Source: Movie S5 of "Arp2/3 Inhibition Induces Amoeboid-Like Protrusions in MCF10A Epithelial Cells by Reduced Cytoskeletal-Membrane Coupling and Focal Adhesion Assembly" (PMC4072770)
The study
The authors inhibit or deplete the actin-nucleating Arp2/3 complex in cultured MCF10A human breast epithelial cells and examine migration, adhesion to the substrate and protrusion of the cell edge.

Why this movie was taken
It compares cell edge behaviour when other parts of the actin machinery are inhibited, with or without Arp2/3 inhibition. SMIFH2 inhibits formins, blebbistatin ("bleb" in the labels) inhibits myosin II ATPase, and CK-869 inhibits Arp2/3. Four labelled panels: top left, 10 µM SMIFH2; bottom left, 10 µM SMIFH2 + 25 µM CK-869; top right, 25 µM blebbistatin; bottom right, 25 µM blebbistatin + 25 µM CK-869. There is no untreated panel. Grey-scale transmitted light, apparently phase contrast, with no fluorescent marker; cells on fibronectin-coated glass. SMIFH2 and CK-869 were added about 4 h before imaging, blebbistatin at the start of imaging. Printed clock (h:min) runs from 00:00 to 08:30; 103 frames, so about 5 min apart. Scale bar 40 µm.

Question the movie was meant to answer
How do cell shape and edge protrusions behave over time under each inhibitor alone and combined with CK-869?

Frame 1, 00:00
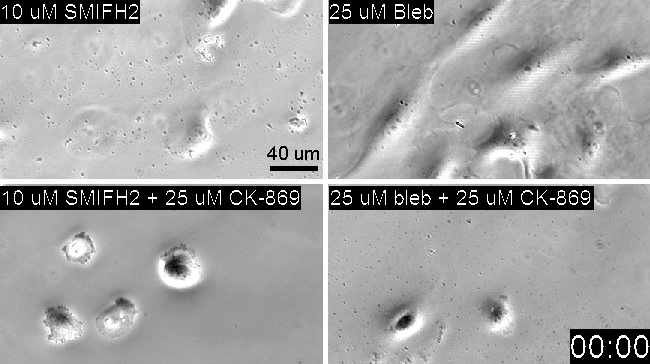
MCF10A epithelial cells spread and crawl by pushing their edge outward with actin. In general, Arp2/3 nucleates the branched networks behind broad lamellipodia, and formins elongate the unbranched filaments of filopodia and contractile bundles. Myosin II pulls on these arrays, drawing the edge back and helping adhesions to fibronectin mature. The experiment removes formin or myosin II activity, with or without Arp2/3, to ask which protrusions the remaining machinery can make.

The panels start at different stages of inhibition. SMIFH2 and CK-869 have acted for about 4 h, while blebbistatin has only just been added, so its two panels are close to a baseline for myosin II loss, and the combination panel should still mostly reflect Arp2/3 inhibition.

With formins inhibited, the lower cell keeps a flat, smooth-edged sheet beside its body, so spreading has persisted; the fainter round patch next to it could be a very flat cell or an inert remnant. With Arp2/3 also inhibited, four isolated cells are compact, about 30 to 40 µm across, with thick, phase-bright bodies and ragged rims of small knobs instead of a smooth lamella. These knobs could be blebs, short spikes or retraction remnants; motion should help separate them. The blebbistatin-only cells are broad and crowded. With added CK-869, the two clearest cells have compact bodies, but the larger also has a broken, ragged margin about 30 µm beyond its body, so its thin edge is irregular before blebbistatin has had long to act. The difference in crowding could itself affect shape.

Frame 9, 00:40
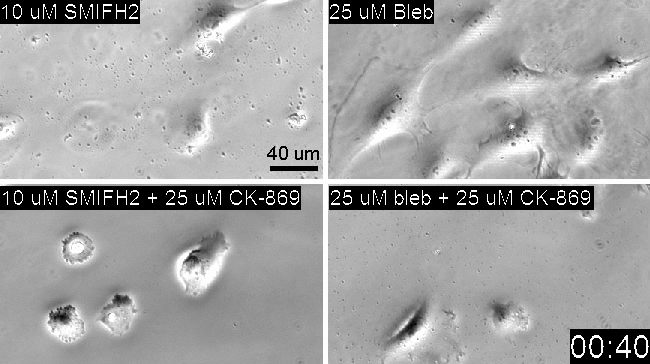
With Arp2/3 and formins both inhibited, cells can still push out their edge, but unevenly. The largest isolated cell puts out a lobe on one side within 5 min, reshapes it, then extends upward and elongates from about 35 to 60 µm. The remaining actin assembly or myosin-driven pressure could drive this; phase contrast cannot tell which. Its three neighbours mostly stay put with scalloped rims. Five-minute sampling is too coarse to exclude short-lived blebs.

In blebbistatin alone, a smooth, rounded front between crowded cells advances about 15 µm in 20 min, then becomes ragged and indistinct where it meets a neighbour. This is probably an Arp2/3-driven lamella, though a widening gap remains possible. Concave margins with fine strands appear nearby, probably because tails detach poorly as myosin activity falls.

With added CK-869, the larger body narrows into a spindle while its ragged margin breaks into separate patches, and the other cell develops a ragged margin too. With SMIFH2 alone, the upper cell lengthens and by 00:40 is joined at its far end to a neighbour by a thin thread, probably a cell–cell contact stretched between them. The lower cell barely changes, and the faint round patch beside it not at all, so that patch may not be a living cell.

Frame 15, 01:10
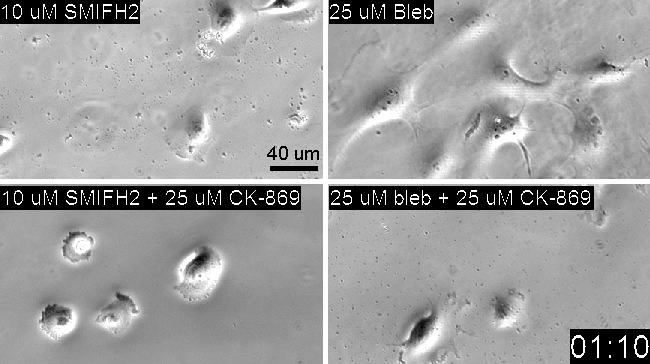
The cell lacking both Arp2/3 and formin activity can still retract and reverse its protrusive side. The largest one loses most of its upper extension within 5 min, rounds up, then spreads a thin, granular margin from the opposite side over the next 20 min. Fast withdrawal fits myosin II pulling in a weakly anchored edge; neither drug here is aimed at it, although SMIFH2 at higher doses also weakens myosin II (PMC8121067). The slower spreading probably reflects residual actin assembly or pressure-driven flow. The three neighbours keep knobby rims that persist and reshape over tens of minutes, which argues against rims made only of short-lived blebs; similar rims appear with CK-869 alone in a companion movie of this study.

In blebbistatin alone, a ragged edge beside a central cell body shifts outward, straightens, then thickens into a dark ridge, probably a lamella ruffling over or against a neighbour. Smooth rounded fronts persist alongside a long unretracted strand.

With CK-869 added, the spindle cell broadens and shows irregular, branching margins. In SMIFH2, the upper cell gathers its body toward the thread that joins it to its neighbour, while a broad, smooth lamella spreads from its lower side, clear by 01:00. Retraction and lamella formation therefore continue together without formin activity.

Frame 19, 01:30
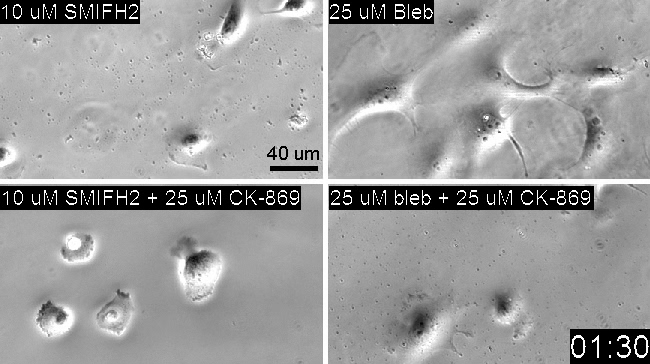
With formins inhibited, the lower spread cell redirects its thin margin: the body shifts downward and a broad sheet with a smooth, slightly concave edge forms ahead of it. This fits Arp2/3-supported lamella formation, with myosin probably tensing the edge between adhesions.

When Arp2/3 is inhibited too, the largest cell reverses again. It stays oval until 01:25, then pushes out a dark, lumpy lobe roughly 20 µm across from its upper side within 5 min, while its lower margin persists. That abruptness favours pressure-driven expansion, though rapid ruffling remains possible. Neighbouring rims stay knobby.

In blebbistatin alone, the dark ridge beside the central body breaks up and fades by 01:25, as expected for a transient ruffle flattening back. To its right, a granular cell narrows into a crescent around a smooth rounded front, perhaps pushed aside by a spreading lamella.

With CK-869 added, both cells still extend thin, ragged margins, one up and left, the other down and right. Peripheral extension therefore continues with Arp2/3 and myosin II both inhibited, but without a smooth front.

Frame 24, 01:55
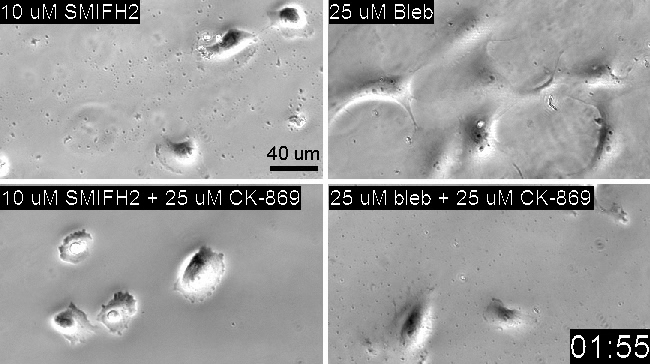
With formins inhibited, cells still hold smooth lamellae and turn. The upper cell's broad, thin sheet, already spread along its lower side, persists as its body swings toward diagonal between 01:40 and 01:45, and the lower cell's sheet pivots from below its body to its left. Arp2/3-driven assembly probably supports both. The thread between the upper cell and its neighbour thins to a faint line by 01:55 as that neighbour rounds up, so the link is weakening.

With Arp2/3 blocked as well, the largest cell's lobe widens across its upper side at 01:35, then is gone by 01:40, leaving an oval body with a scalloped rim. The lower-left cell, largely stationary until now, extends a ragged margin to its neighbour by 01:50, so it is not immobile.

In blebbistatin alone, the rounded front above the central bridge flattens into fine, concave strands, and the dark strand below the central body recedes, probably as adjoining lamellae rearrange.

With CK-869 added, the larger cell loses its branched right-hand margin by 01:50 and narrows into a spindle, but keeps fine rays and a ragged patch on its left; its neighbour drops its lower margin and elongates sideways. Withdrawal under blebbistatin suggests actin disassembly, membrane tension or residual myosin activity, weakening retraction as specific evidence for myosin II.

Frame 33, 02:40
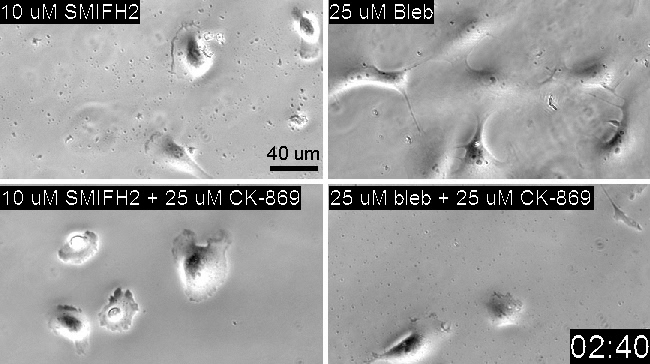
With formins inhibited, cells migrate with persistent lamellae. The upper cell parts from its neighbour by 02:00, when the thread between them has gone and the neighbour is round. The upper cell's lamella then swings from its lower to its left side by 02:10; its body follows past the stationary granular cluster and ends behind a wide, ruffled edge. The lower cell keeps its leading sheet but draws out a long tail by 02:40. Arp2/3 probably drives the fronts, while impaired contractile-bundle assembly or stronger adhesion could slow release of the tail, although the broken thread shows that links can still give way.

With Arp2/3 also blocked, the largest cell protrudes without settling on a direction. Its upper spike becomes a fan by 02:10, extension shifts rightward, then two lobes flank a notch, with little net body displacement. The lower-left cell loses contact with its neighbour, spreads a lower crescent, then narrows it to a tail.

In blebbistatin alone, a smooth arc sharpens beside the central body, probably an advancing lamella, while fine strands remain at the right-hand crescent. With CK-869 added, the larger cell turns and shifts downward with irregular margins, so displacement persists; the smaller stays nearly in place as its rim reshapes.

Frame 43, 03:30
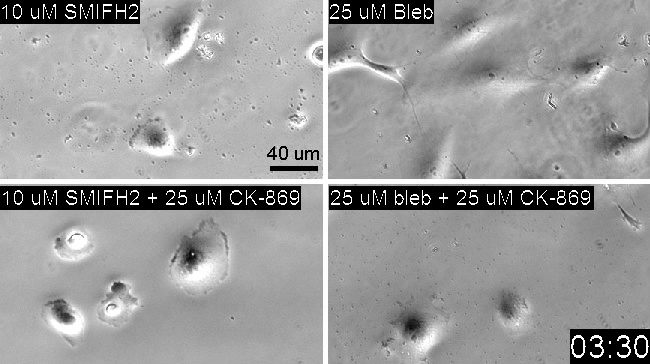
With formins inhibited, cells can still complete the crawling cycle. The lower cell holds its long tail until 03:00, shortens it to a stub by 03:05 and by 03:10 is a compact fan with its front to the left. A delay then quick release suggests adhesions yielding to elastic recoil or myosin II, so impaired tail release was at most a delay. The upper cell advances away from the granular cluster, stretching its rear into a long, taut edge.

With Arp2/3 also blocked, the largest cell's two lobes merge into a broader rim by 02:50, withdraw by 02:55, then re-form at shifting sites without moving the body far. By 03:30 the middle neighbour's dark upper lobe has gathered into a bulbous knob, perhaps a bleb or folded ruffle.

In blebbistatin alone, the central lower cell thins to a spike and slides out of view as its adjoining arc vanishes; the left strand remains unretracted. With CK-869 added, the larger cell rounds from spindle to ragged, multidirectional spreading, while the smaller withdraws a 02:50–03:05 extension by 03:20.

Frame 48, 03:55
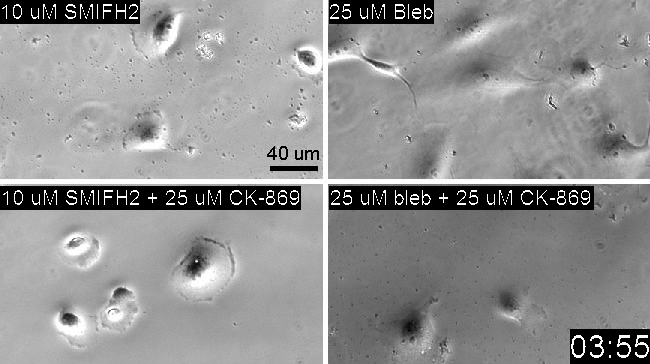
With myosin II inhibited, cells can still withdraw tails, but slowly here. In blebbistatin alone, the left strand, unretracted in earlier notes, loses roughly 20 µm of its fine end over 25 min and curves as it shortens. Adhesion turnover with membrane tension or elastic recoil could drive this, as could residual myosin activity.

With CK-869 added, the smaller cell builds a thin, ragged margin down and right, visible by 03:45 and still present at 03:55, while the larger cell gathers its irregular margin toward its upper right. Extensions therefore persist for at least 10 min without becoming a smooth lamella.

With formins and Arp2/3 inhibited, the largest cell keeps switching protrusive sites, upper left and then upper right, before rounding behind a dark rim. The long band crossing it only at 03:45 may be drifting material. The middle neighbour's dark knob persists and broadens, favouring a folded ruffle over a bleb.

In SMIFH2 alone, the lower cell shifts left behind its front, trailing a new tail, and the upper cell's former neighbour, which had moved partly out of view, returns at the edge of the field.

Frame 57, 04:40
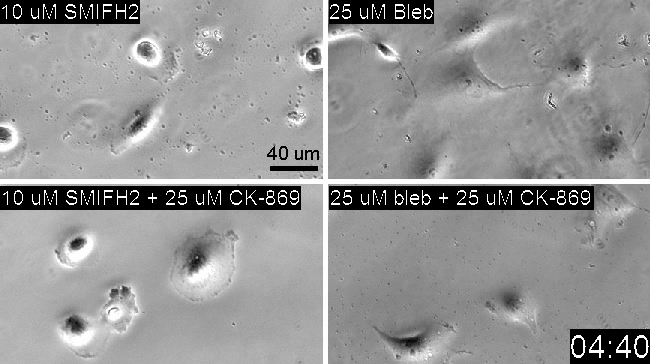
With myosin II and Arp2/3 both inhibited, cells still spread, polarise and keep their edges under tension. The larger cell stretches its compact body sideways within about 15 min, then holds a smooth, concave upper edge between a pointed left end and a ragged right one. Membrane tension, passive elasticity or residual myosin activity probably supports this arc, so concave edges are weak evidence for myosin II. The smaller cell tapers its lower-right margin and adds a lumpy left one, while a ragged-edged cell enters at upper right.

In blebbistatin alone, a smooth arc sharpens beside the central body; it could be an advancing lamella or a concave edge left by retraction. The left strand's body compacts while its thin tail persists.

With formins inhibited, the upper cell backtracks toward its rear and rounds up between 04:30 and 04:40, keeping a thin margin.

With Arp2/3 also blocked, the middle neighbour's knob divides into several lumps, favouring ruffling. The upper-left cell switches its margin from right to lower left, while the largest stays put.

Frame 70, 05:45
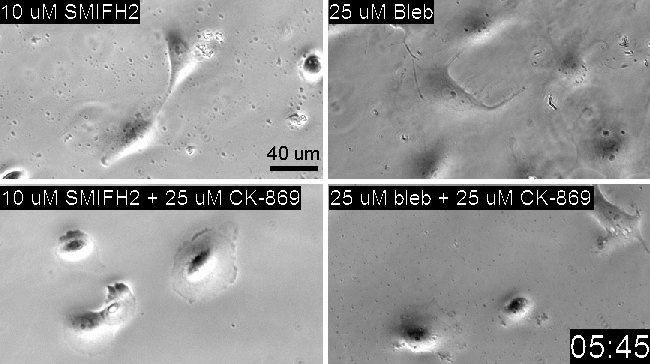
With formins inhibited, a rounded cell can respread and repolarise quickly. The upper cell stays compact until about 05:00, its thin margin touching the upper tip of the lower cell. It then lengthens by 05:10 with a ruffled edge toward the granular cluster and widens into a fan with taut, concave sides. The touching side becomes its rear and draws out into a narrow neck by 05:10, so the two cells stay joined to 05:45, probably by a contact made while the upper cell was round. Arp2/3-driven assembly probably spreads the front while myosin II tenses the flanks.

With Arp2/3 also blocked, the lower-left cell reaches its middle neighbour by 05:00 and stays joined. That neighbour's lobe reaches outward at 05:25 but folds back by 05:35. The upper-left cell sends a fine process toward the pair.

In blebbistatin alone, the left strand's body leaves view, leaving a fine tail. The smooth arc shifts about 20 µm together with the central body, so a retreating concave rear now seems likelier than an advancing lamella.

With CK-869 added, the larger cell loses its concave arc by about 05:00, so that tension was temporary, then tapers downward and respreads raggedly. The smaller cell becomes compact.

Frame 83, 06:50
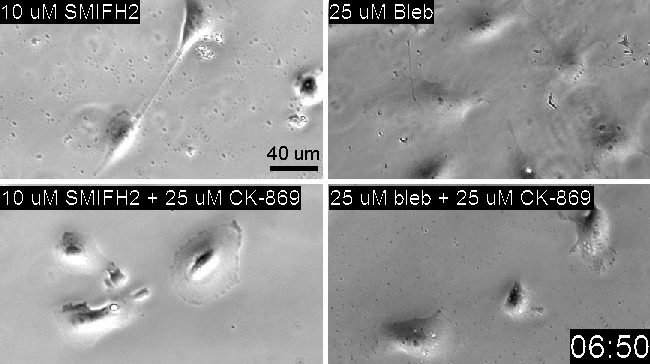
With formins inhibited, the two cells separate without releasing their connection. The upper cell moves away past the granular cluster, while the curved bridge to the lower cell straightens by 06:20 and lengthens from roughly 35 to 65 µm by 06:50. Its straightness implies tension, probably from front traction pulling against a sticky junction or tail; impaired release remains possible, but the lower cell's earlier recoil and the upper cell's earlier broken thread show that SMIFH2 does not always block it.

With Arp2/3 also blocked, the middle neighbour's lobe fans out, then splits into dark lumps by 06:50, probably folded ruffles or partly withdrawn margin. One lump lies against the tip of the upper-left cell, which now tapers toward the pair, so these two may be touching. The largest cell keeps a broad, thin, scalloped margin, so spread area can persist without net movement.

In blebbistatin alone, the concave arc flattens and fades as its cell narrows, supporting a retreating edge; the departed left cell's tail still persists, its tip now lying over the central cell.

With CK-869 added, the upper-right cell withdraws its long side process by 06:05, then extends raggedly downward, while the larger cell flattens and broadens. Retraction and respreading therefore continue despite both inhibitors.

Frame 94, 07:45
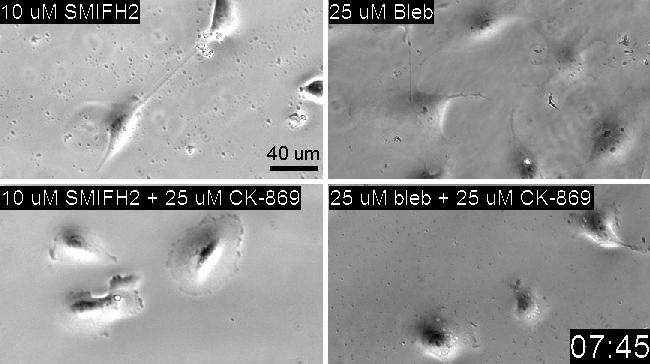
With myosin II inhibited, cells still form taut, concave edges, with or without CK-869. In blebbistatin alone, the central cell draws in a smooth arc beneath a rightward process that stays thin and kinked, probably still attached at its tip. The fine strand above it is the departed left cell's old tail, which still spans from the edge of the field to the central cell. With CK-869 added, the upper-right cell's ragged processes become corners by 07:35, with a smooth arc between them, then its body shifts upward and right. Membrane tension and elasticity between adhesions probably suffice, though residual myosin activity remains possible; in other cells, inward arcs form between adhesive sites even without myosin IIA (PMC8391736). The larger cell stretches sideways until 07:10, then gathers and rounds by 07:35.

With formins and Arp2/3 both inhibited, the middle neighbour's lumps give way to a sheet by 07:00, then lobes and dark ridges shift around the same side within 5–10 min, favouring repeated ruffling and folding. The largest cell stays broad and scalloped, almost stationary.

With formins inhibited, the intercellular bridge swings as the upper cell moves right and thins with little lengthening, but has not released.

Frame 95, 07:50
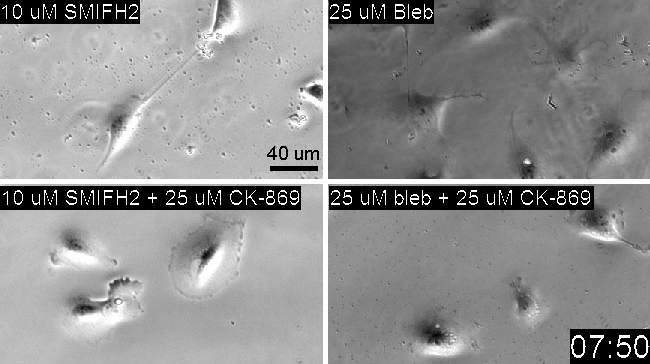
With formins and Arp2/3 both inhibited, the middle neighbour quickly reorganises its edge. Within 5 min its jagged, dark upper lobe opens into a rounded fan rimmed with small knobs, while the long dark ridge over its body shortens. This fits a folded margin unfolding and respreading, driven by residual actin assembly or pressure, and supports the earlier ruffling interpretation. The largest cell becomes more angular at its upper right but barely moves.

In blebbistatin alone, the central cell's concave arc draws in by only 1–2 µm, in line with the roughly 0.3 µm/min it has kept since 07:20, while the kinked process keeps its tip in place. That strengthens the idea that the tip is anchored and the edge beneath it is retracting slowly and steadily. The overall darkening of this panel makes the fading of faint strands unreliable evidence of withdrawal.

With CK-869 added, the upper-right cell keeps its concave edge and side process. With SMIFH2 alone, the bridge still holds.

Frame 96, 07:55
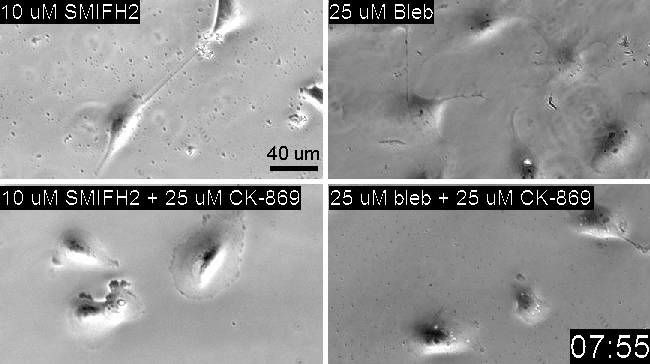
With formins and Arp2/3 both inhibited, the middle neighbour cannot keep its newly spread edge in place. The rounded fan seen at 07:50 collapses within 5 min into two clusters of dark lumps along the upper side, while the opposite margin stays spread. This speed and one-sidedness fit a poorly anchored sheet lifting and folding back, probably drawn in by membrane tension or still-active myosin II. Respreading and folding have now alternated at one site, which again favours ruffling over isolated blebs. The largest cell keeps its broad, scalloped margin.

In blebbistatin alone, a dark, curved ridge about 20 µm long appears below the central cell. It may be a ruffle on a thin lamella, but drifting or settled material is possible until it persists or changes shape. The kinked process and the departed cell's tail remain, while the concave edge draws in by about another 2 µm, so attachment outlasts slow retraction.

With CK-869 added, the smaller cell's lower margin rounds slightly. With SMIFH2 alone, the bridge still holds.

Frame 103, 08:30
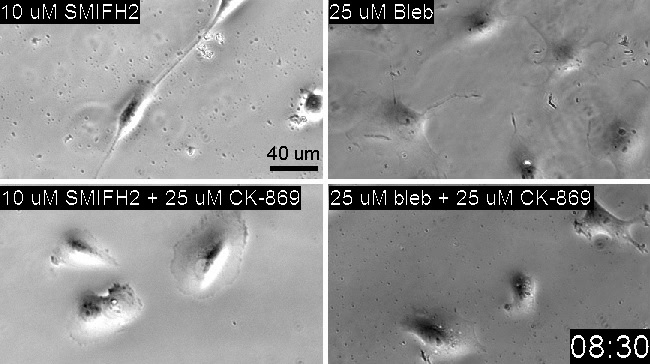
With myosin II inhibited, long-held tethers can still part. In blebbistatin alone, the tail that the departed left cell left stretched to the central cell loses its far end between 08:15 and 08:20, shortening by about 30 µm while its near end stays fixed on the central cell. The kinked process stays extended, so release is local to each attachment, and elastic recoil could drive it. The ridge below the cell keeps its length and sharp outline to 08:30 as it shifts roughly with the cell body. A ruffle would probably have reshaped by now, so settled debris or a drug aggregate riding on the cell is at least as likely; blebbistatin precipitates slowly above about 10 µM (PMC4886532).

With CK-869 added, the smaller cell raises two short horns by 08:00, loses them by 08:25, then extends a knobbed process from its lower left. The upper-right cell changes from a tapered body to branching, ragged corners around a concave edge between 08:20 and 08:25. Residual actin assembly or margin collapse between adhesions could produce this.

With formins and Arp2/3 both inhibited, the middle neighbour spreads a fan by 08:10, folds it by 08:25 and partly respreads, continuing its ruffling cycle.

With formins inhibited, the lower cell shifts 10–15 µm along the intact bridge, probably pulled by its departing neighbour, though its own crawling could contribute. Edge activity therefore persists in all four treatments; without an untreated panel, how much is lost remains uncertain.

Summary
Crawling cells push their edge out with actin, anchor it to fibronectin, and pull in the rear. All four treatments left parts of this cycle running. With formins inhibited, cells made broad, thin lamellae, turned and crawled (01:00–03:30); a thread between two neighbours broke by 02:00, and a long tail was released within 5–10 min (03:00–03:10). Two cells that touched by about 05:00 then stayed joined by a lengthening bridge. With Arp2/3 also inhibited, compact cells with knobby rims extended and withdrew lobes repeatedly (00:40–03:30) with little net travel. The largest gradually spread into a broad, scalloped margin, while a neighbouring pair, in contact since about 05:00, spread and folded an edge until 08:30. With blebbistatin alone, early smooth fronts gave way to long tails, concave arcs retreating at about 0.3 µm/min, and local release, slow at 03:30–03:55 but abrupt when an old tail parted at 08:15–08:20. With CK-869 added, cells changed shape repeatedly, with ragged margins and occasional concave arcs. Residual actin assembly, pressure or membrane tension could drive the activity under double inhibition.

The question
The movie answers this partly. Edges stay dynamic under every treatment, but their form differs. SMIFH2 cells keep smooth, directed lamellae (01:55, 03:55). Blebbistatin cells show smooth fronts early (00:40), then thin tails and concave edges (03:55, 07:45, 08:30). Adding CK-869 gives irregular edges: knobby, scalloped or folding with SMIFH2 (00:00, 03:55, 07:45), ragged and often shifting with blebbistatin (01:55, 08:30). In companion movies from the same study, knobby rims and folding lobes also appear with CK-869 alone, while wild-type cells are smooth-edged and motile, so these forms probably reflect Arp2/3 loss more than loss of formins or myosin II. This fits Arp2/3 supporting smooth, persistent lamellae, with neither formins nor myosin II strictly required for edge movement. A companion cell in another Arp2/3 inhibitor, CK-312, keeps a smooth lamellipodium, so smoothness alone does not prove Arp2/3 activity. Few cells, unequal crowding and no untreated or CK-869-only panel here prevent measuring each drug's effect. Phase contrast cannot show the actin networks or confirm complete inhibition, and SMIFH2 can also affect myosin II (PMC8121067).

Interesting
1. The largest cell in SMIFH2 + CK-869 spreads from about 40 µm across at 00:00 to about 55 µm by 04:40 and 60–70 µm by 07:45. Another actin nucleator could support this, or the drugs could lose potency; fibroblasts lacking Arp3 also spread well (PMC7882613), but with raised formin levels. The spreading is clear in one cell; the cause is a guess. Refreshing the drugs, washout and live actin imaging in Arp2/3-depleted cells would test it.

2. The joined pair in that panel repeatedly opens and folds its edge over 5–30 min (07:45–08:30). A cell in CK-869 alone does much the same in a companion movie, so formin inhibition is probably not needed. Poor anchorage under membrane tension or myosin II pulling could explain it. Folding is fairly convincing, the mechanism uncertain. Paxillin and membrane markers with interference reflection imaging, plus added blebbistatin, would help.

3. The SMIFH2 bridge lasts about 3.5 h and straightens under apparent tension, and the lower cell shifts along it, yet an earlier thread in the same panel broke by 02:00. A wild-type cell in a companion movie draws out a similar thread and loses it within about 30 min. The bridge could be a cell–cell junction, an adherent tail or an intercellular tube. Persistence is clear, pulling probable. E-cadherin labelling, a membrane marker and laser cutting to look for recoil would distinguish these, with many untreated pairs as controls.

